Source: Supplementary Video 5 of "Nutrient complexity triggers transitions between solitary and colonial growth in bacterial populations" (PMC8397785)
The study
The authors grow the aquatic bacterium Caulobacter crescentus in microfluidic chambers fed either the polysaccharide xylan or its constituent monosaccharide xylose, and use single-cell time-lapse imaging to ask how the type of carbon source affects growth, position and movement of cells.

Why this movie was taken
It shows strain NA1000, which lacks the adhesive holdfast used to attach to surfaces, with xylose (0.05%) as the sole carbon source. A companion movie shows the same strain on xylan. Single panel, labelled "NA1000-Xylose". Magenta is false colour, presumably for the constitutively expressed fluorescent protein mKate2, which marks whole cells and does not report a process. Chambers are 60 × 60 × 0.56 µm, so cells are held in a monolayer; medium enters by diffusion; 30 °C. Images were taken every 8 min; the printed clock runs from 0 h to 17 h. Scale bar 5 µm.

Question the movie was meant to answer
How do the number, arrangement, shape and growth of cells without a holdfast behave over time on xylose?

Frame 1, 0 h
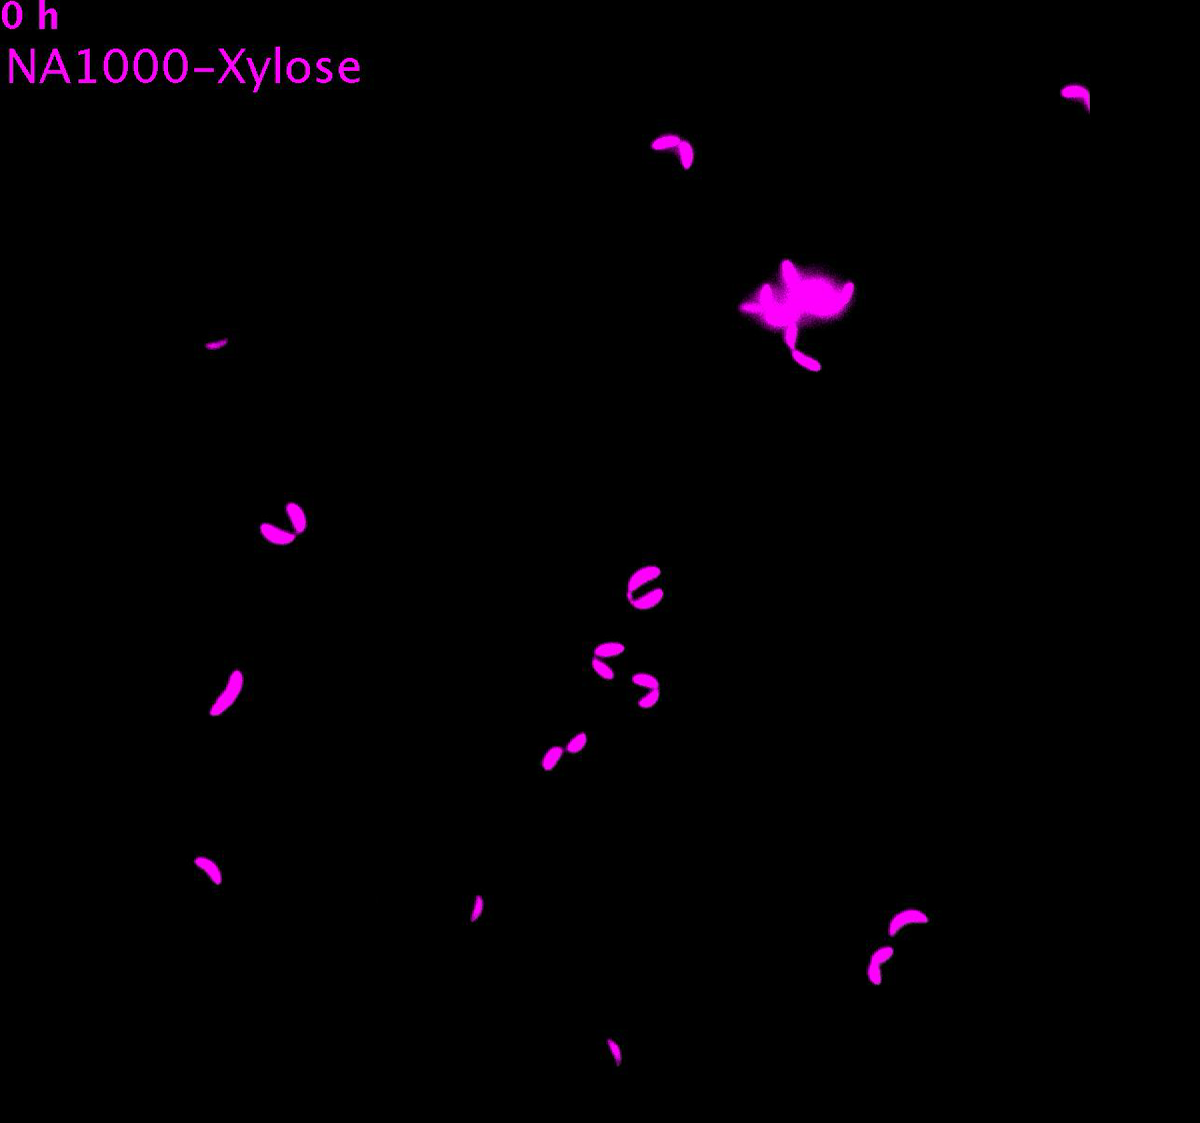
Caulobacter crescentus is a curved bacterium that divides asymmetrically. A stalked mother cell repeatedly releases a flagellated swarmer, which, as known from other work, must shed its flagellum and become stalked before it can replicate its DNA and divide. In wild type, a sticky polar holdfast anchors cells to surfaces and to each other. NA1000 lacks it, so daughters here should be held only by incomplete separation, crowding or confinement. Xylose is a small sugar that each cell can import and catabolise directly, with no need for shared extracellular digestion as for xylan. The movie thus asks whether such cells multiply and then stay together or disperse. mKate2, presumably constitutive, outlines cell bodies only; thin stalks and flagella would probably go unseen.

At 0 h the population is sparse, mostly single cells and pairs scattered across the chamber. Many pairs are joined end to end at a narrow waist and folded into a V or C, as expected of late predivisional cells or newly divided sisters, so much of the population was probably already cycling when loaded. One compact clump, with rods projecting from a blurred, unresolvable core, shows that some cells are clustered without a holdfast. Its cause cannot be told from one frame; tangled siblings or carry-over from loading are possible. Growth and motility cannot yet be judged.

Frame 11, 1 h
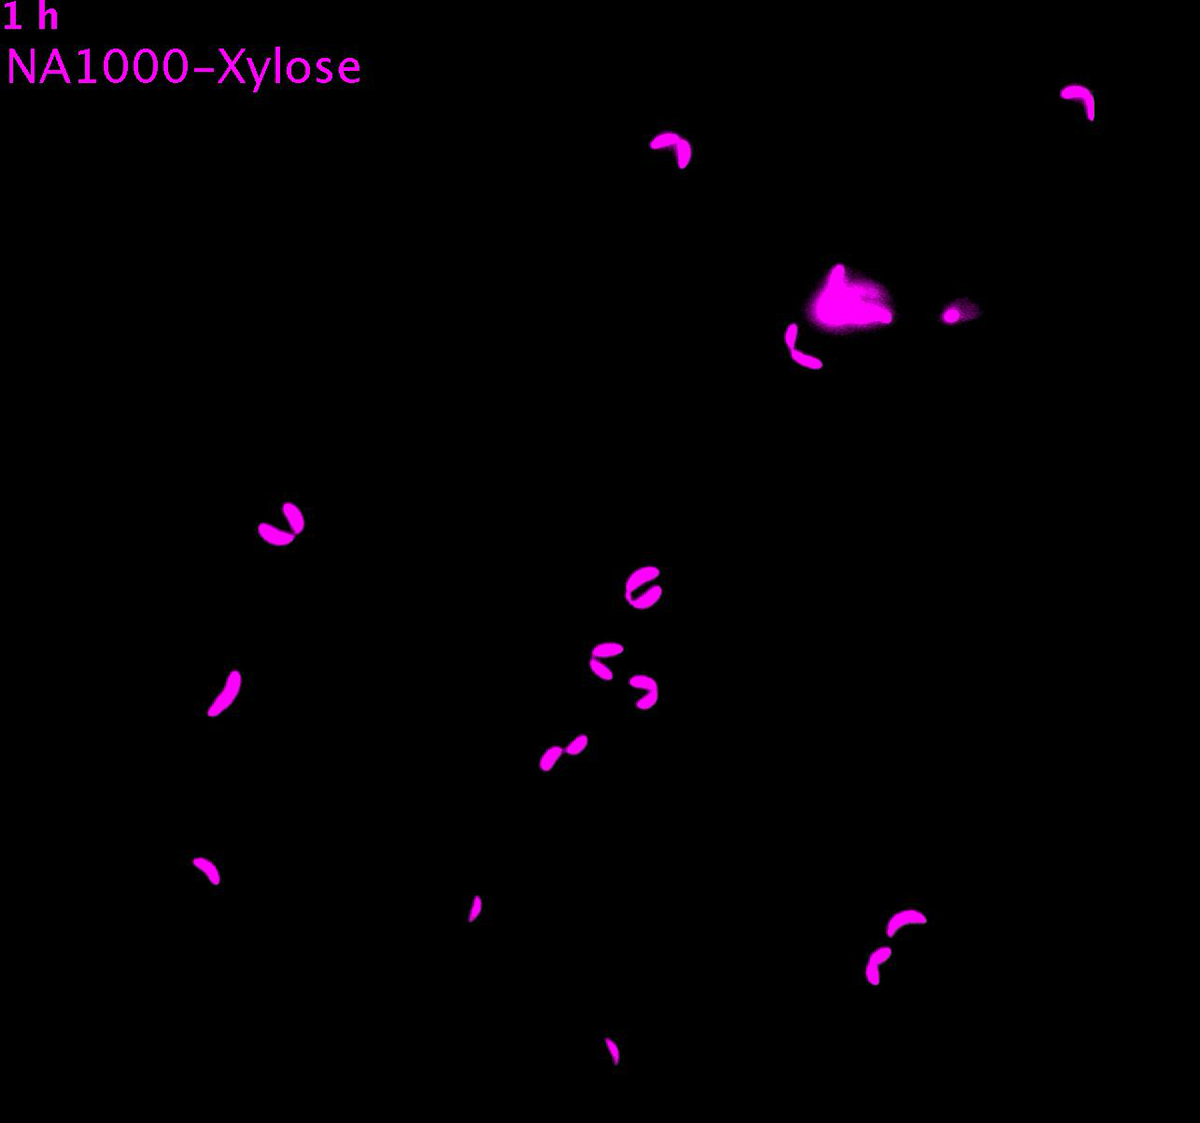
The clump is loosening within the first hour, while the scattered cells stay where they were and show no obvious growth. Its outline rearranges, its bulk shifts away from an end-to-end pair that had touched its edge, and that pair stays behind. Another bent pair now lies on the clump's far side; it may have been shed from the clump or have swum in. This pair was sharp earlier in the hour but is now smeared, and the core is blurred too, suggesting motion during exposure, probably swimming or wobbling by flagellated cells. So some contacts are weak and reversible, as expected without holdfasts.

The folded pairs elsewhere neither elongate visibly nor separate, which weakens my earlier inference that much of the population was actively cycling. They may be lagging while adapting to xylose, with the shallow chamber probably pinning them. One faint single cell has disappeared; departure is likelier than lysis, but neither was seen.

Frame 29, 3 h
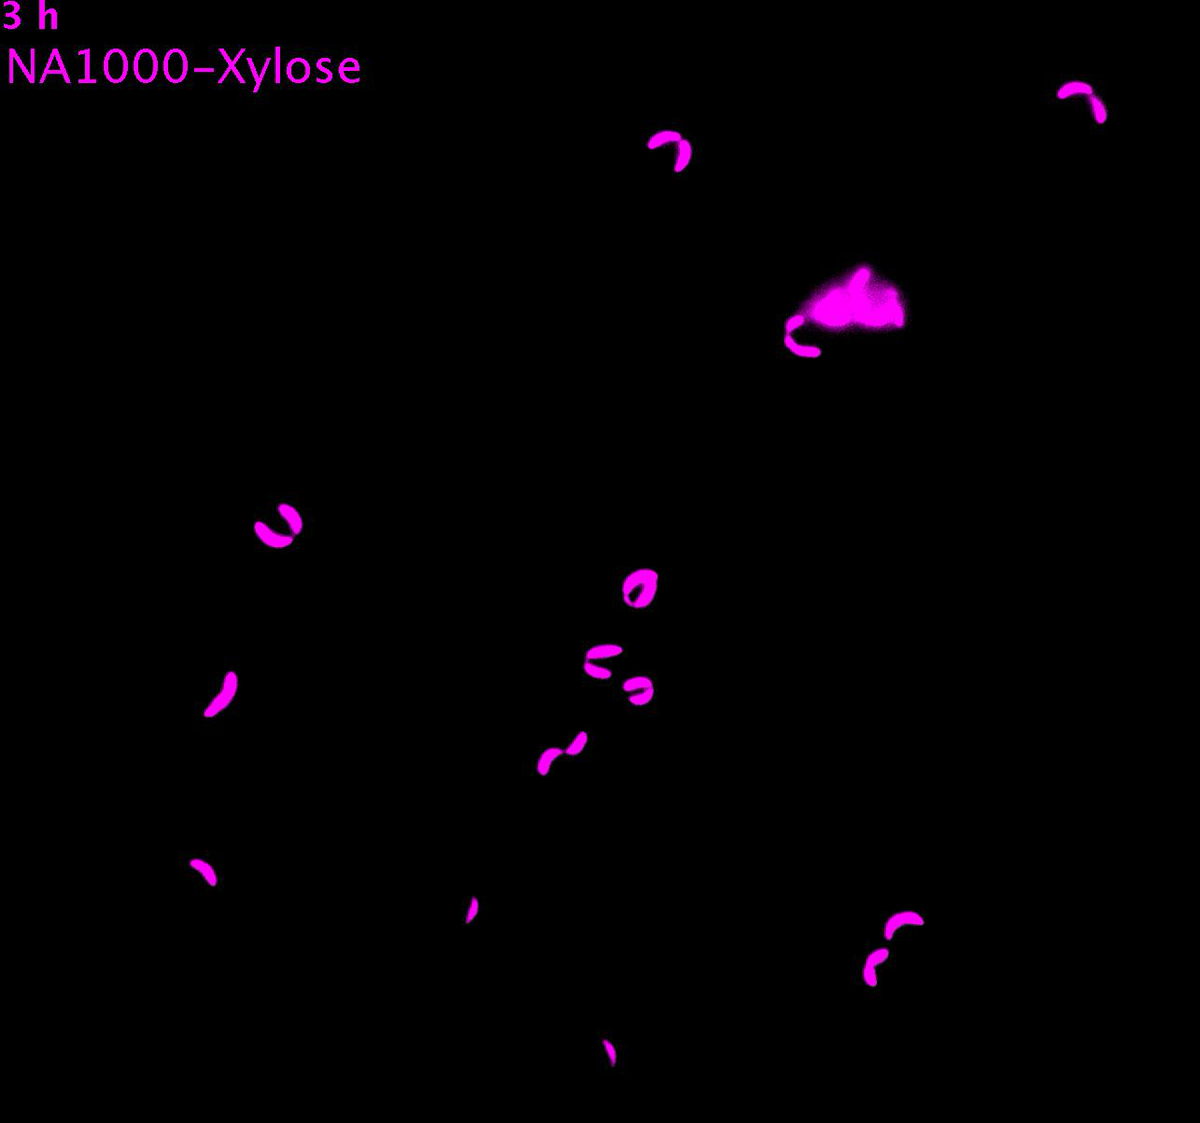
Growth is now visible but slow. The clearest case is the solitary bent cell nearest the chamber's far corner, beyond the clump. The imaged area cuts off its outer side until almost 2 h, so its early gain is only exposure; once wholly in view it still lengthens by about 1 µm and its waist narrows, so it is probably constricting toward division. Several folded pairs lengthen a little, and in two near the chamber's middle the free ends curl toward each other, nearly closing a ring. Growth of curved cells joined at one end could produce this. No pair visibly separates, and the small, thin singles barely change, so cells differ in how far they have resumed growth, if at all. This supports a lag or slow cycle rather than arrest.

The smeared pair beside the clump vanishes early in the interval as the clump broadens on that side. It may have rejoined or swum off. The clump then stays cohesive while its cells rearrange, and the neighbouring pair touches it again as that pair grows and bends. My earlier "loosening" therefore looks like reshuffling, not dispersal.

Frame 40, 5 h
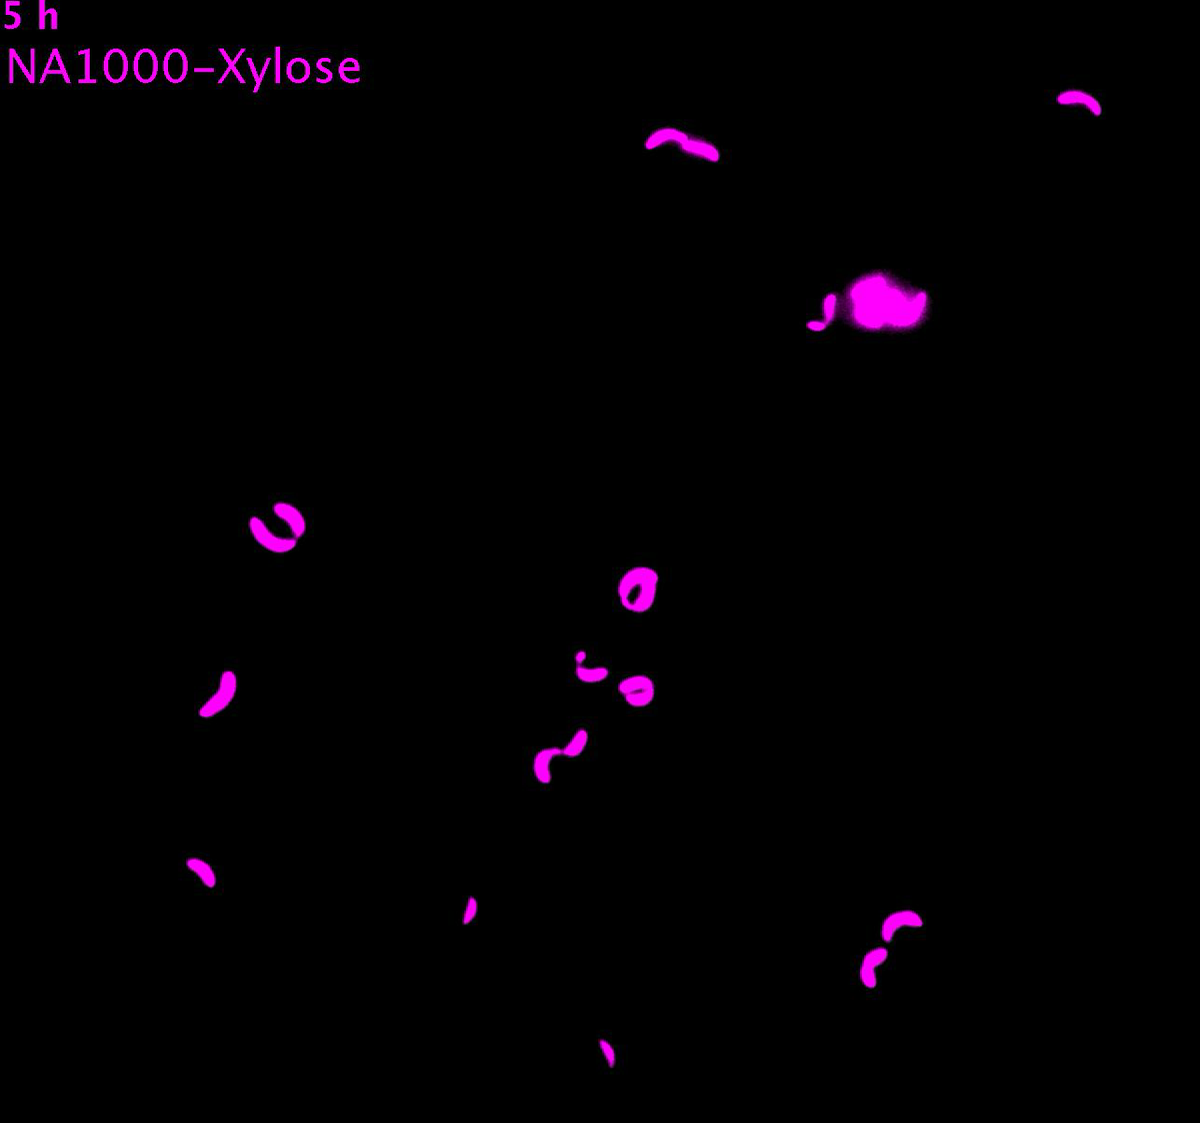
The first division now completes, and a daughter leaves. The bent cell in the far corner, suspected earlier of constricting, swings its outer half outward about the waist, and by 4 h that half is gone while its sister stays put. The lost half is probably the flagellated swarmer, though its swimming was not seen; without a holdfast, the remaining cell is perhaps held by the shallow chamber.

Two joined pairs, one beside the clump and one mid-chamber, each abruptly lose length late in the interval, leaving a rod with a short stub. Shedding a daughter fits best, but the stub could be a tilted cell. Another pair lengthens and unfolds, so its joint is flexible; the thin singles still lag.

The clump also sheds a whole lobe near 4 h, when a lone cell briefly appears on its other side, then regains a little bulk. My "reshuffling, not dispersal" was therefore too strong: the clump partly disperses, leaving a cohesive core.

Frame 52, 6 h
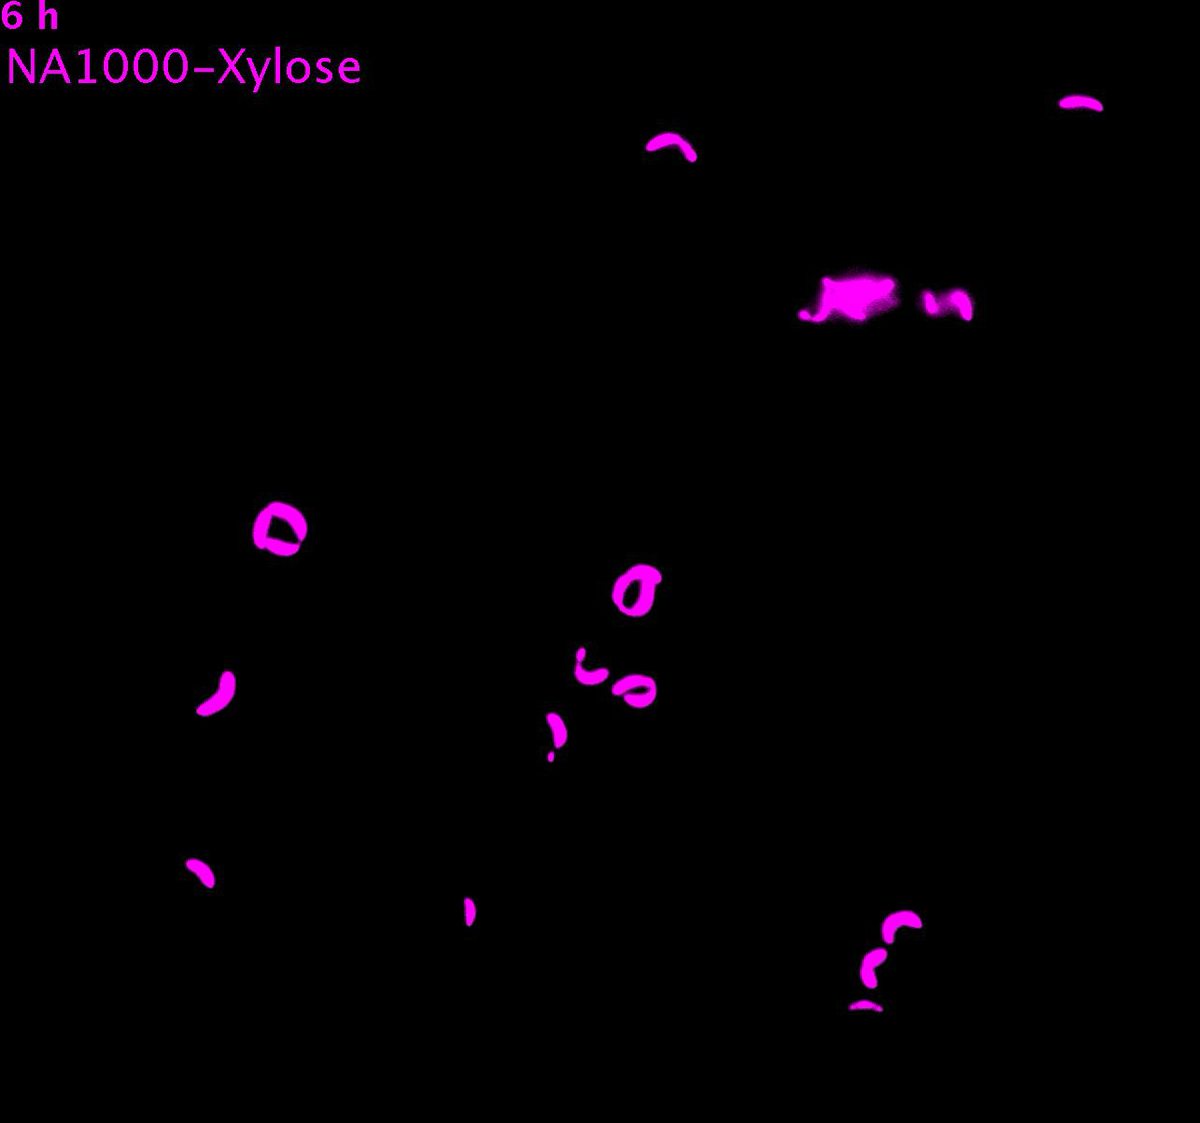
Divisions are now coming in succession, and each one sends a daughter away instead of building a group. The top pair hinges at its joint and loses its outer half. The far-corner cell constricts, then loses its outer part for the second time, about an hour and three-quarters after the first. The same sister staying put and dividing again fits a stalked mother cell, which in Caulobacter needs no swarmer-to-stalked delay. Both remaining cells start regrowing.

The mid-chamber pair also loses one half, and the remaining cell swings around its small stub, perhaps a weak or mechanical tether. In the ring-forming pair near the chamber's side, growth closes the gap between the free ends.

A cell briefly appears beside the clump, then vanishes as the clump broadens, so it may have joined. The clump later stretches and sheds a blurred fragment while its core merges with the neighbouring pair. One thin single leaves its place late as a thin cell appears beside the pair nearest it; these may be the same cell moving.

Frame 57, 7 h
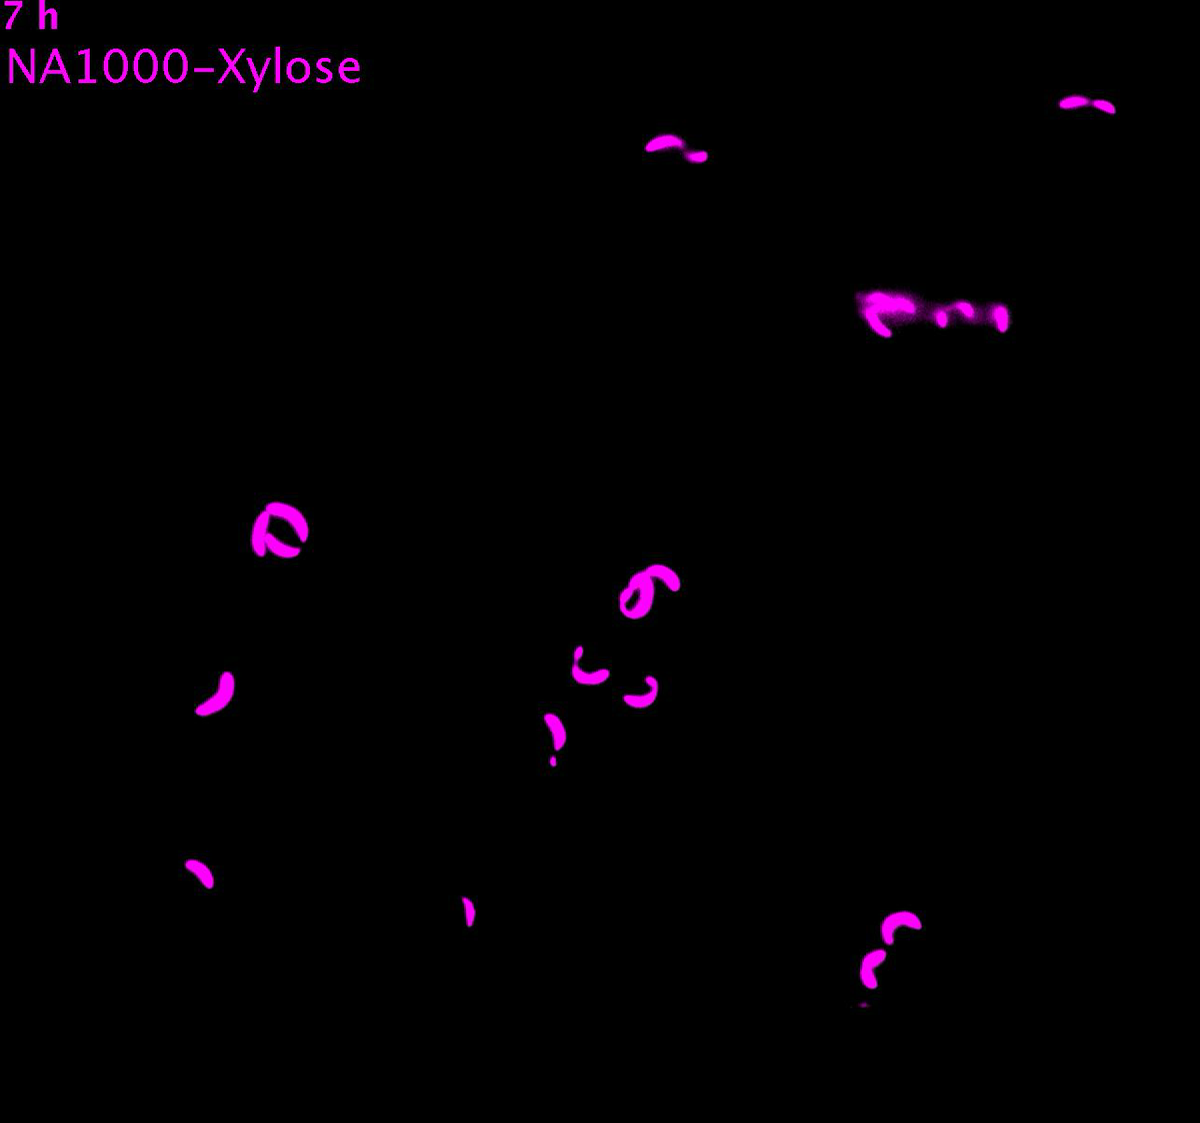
Established mother cells keep cycling, and again division sends daughters away. The far-corner cell, which lost a daughter shortly before the last note, has already regrown and gained a waist, heading toward a third release; the top cell has constricted too, its outer half hinging outward. Such quick repetition fits stalked cells with no swarmer delay. In the lower mid-chamber ring, the joined cells part at one end and one half vanishes within a single 8-min step, leaving a hooked sister; swimming or drifting off is likely. The upper ring's outer cell swings free but stays joined, probably late in separation.

The clump's core thins until individual rods are resolved. On its near side, the remnant of the neighbouring pair abruptly disappears from its place and the core is reduced to a few rods; it may have left or folded into them. A few blurred cells remain strung out on the opposite side, so the clump is still dispersing.

The thin cell beside the pair near the chamber's lower edge shrinks to a dim dot one step later and the dot stays put, so departure, tilting or lysis are all possible. The small singles still barely grow.

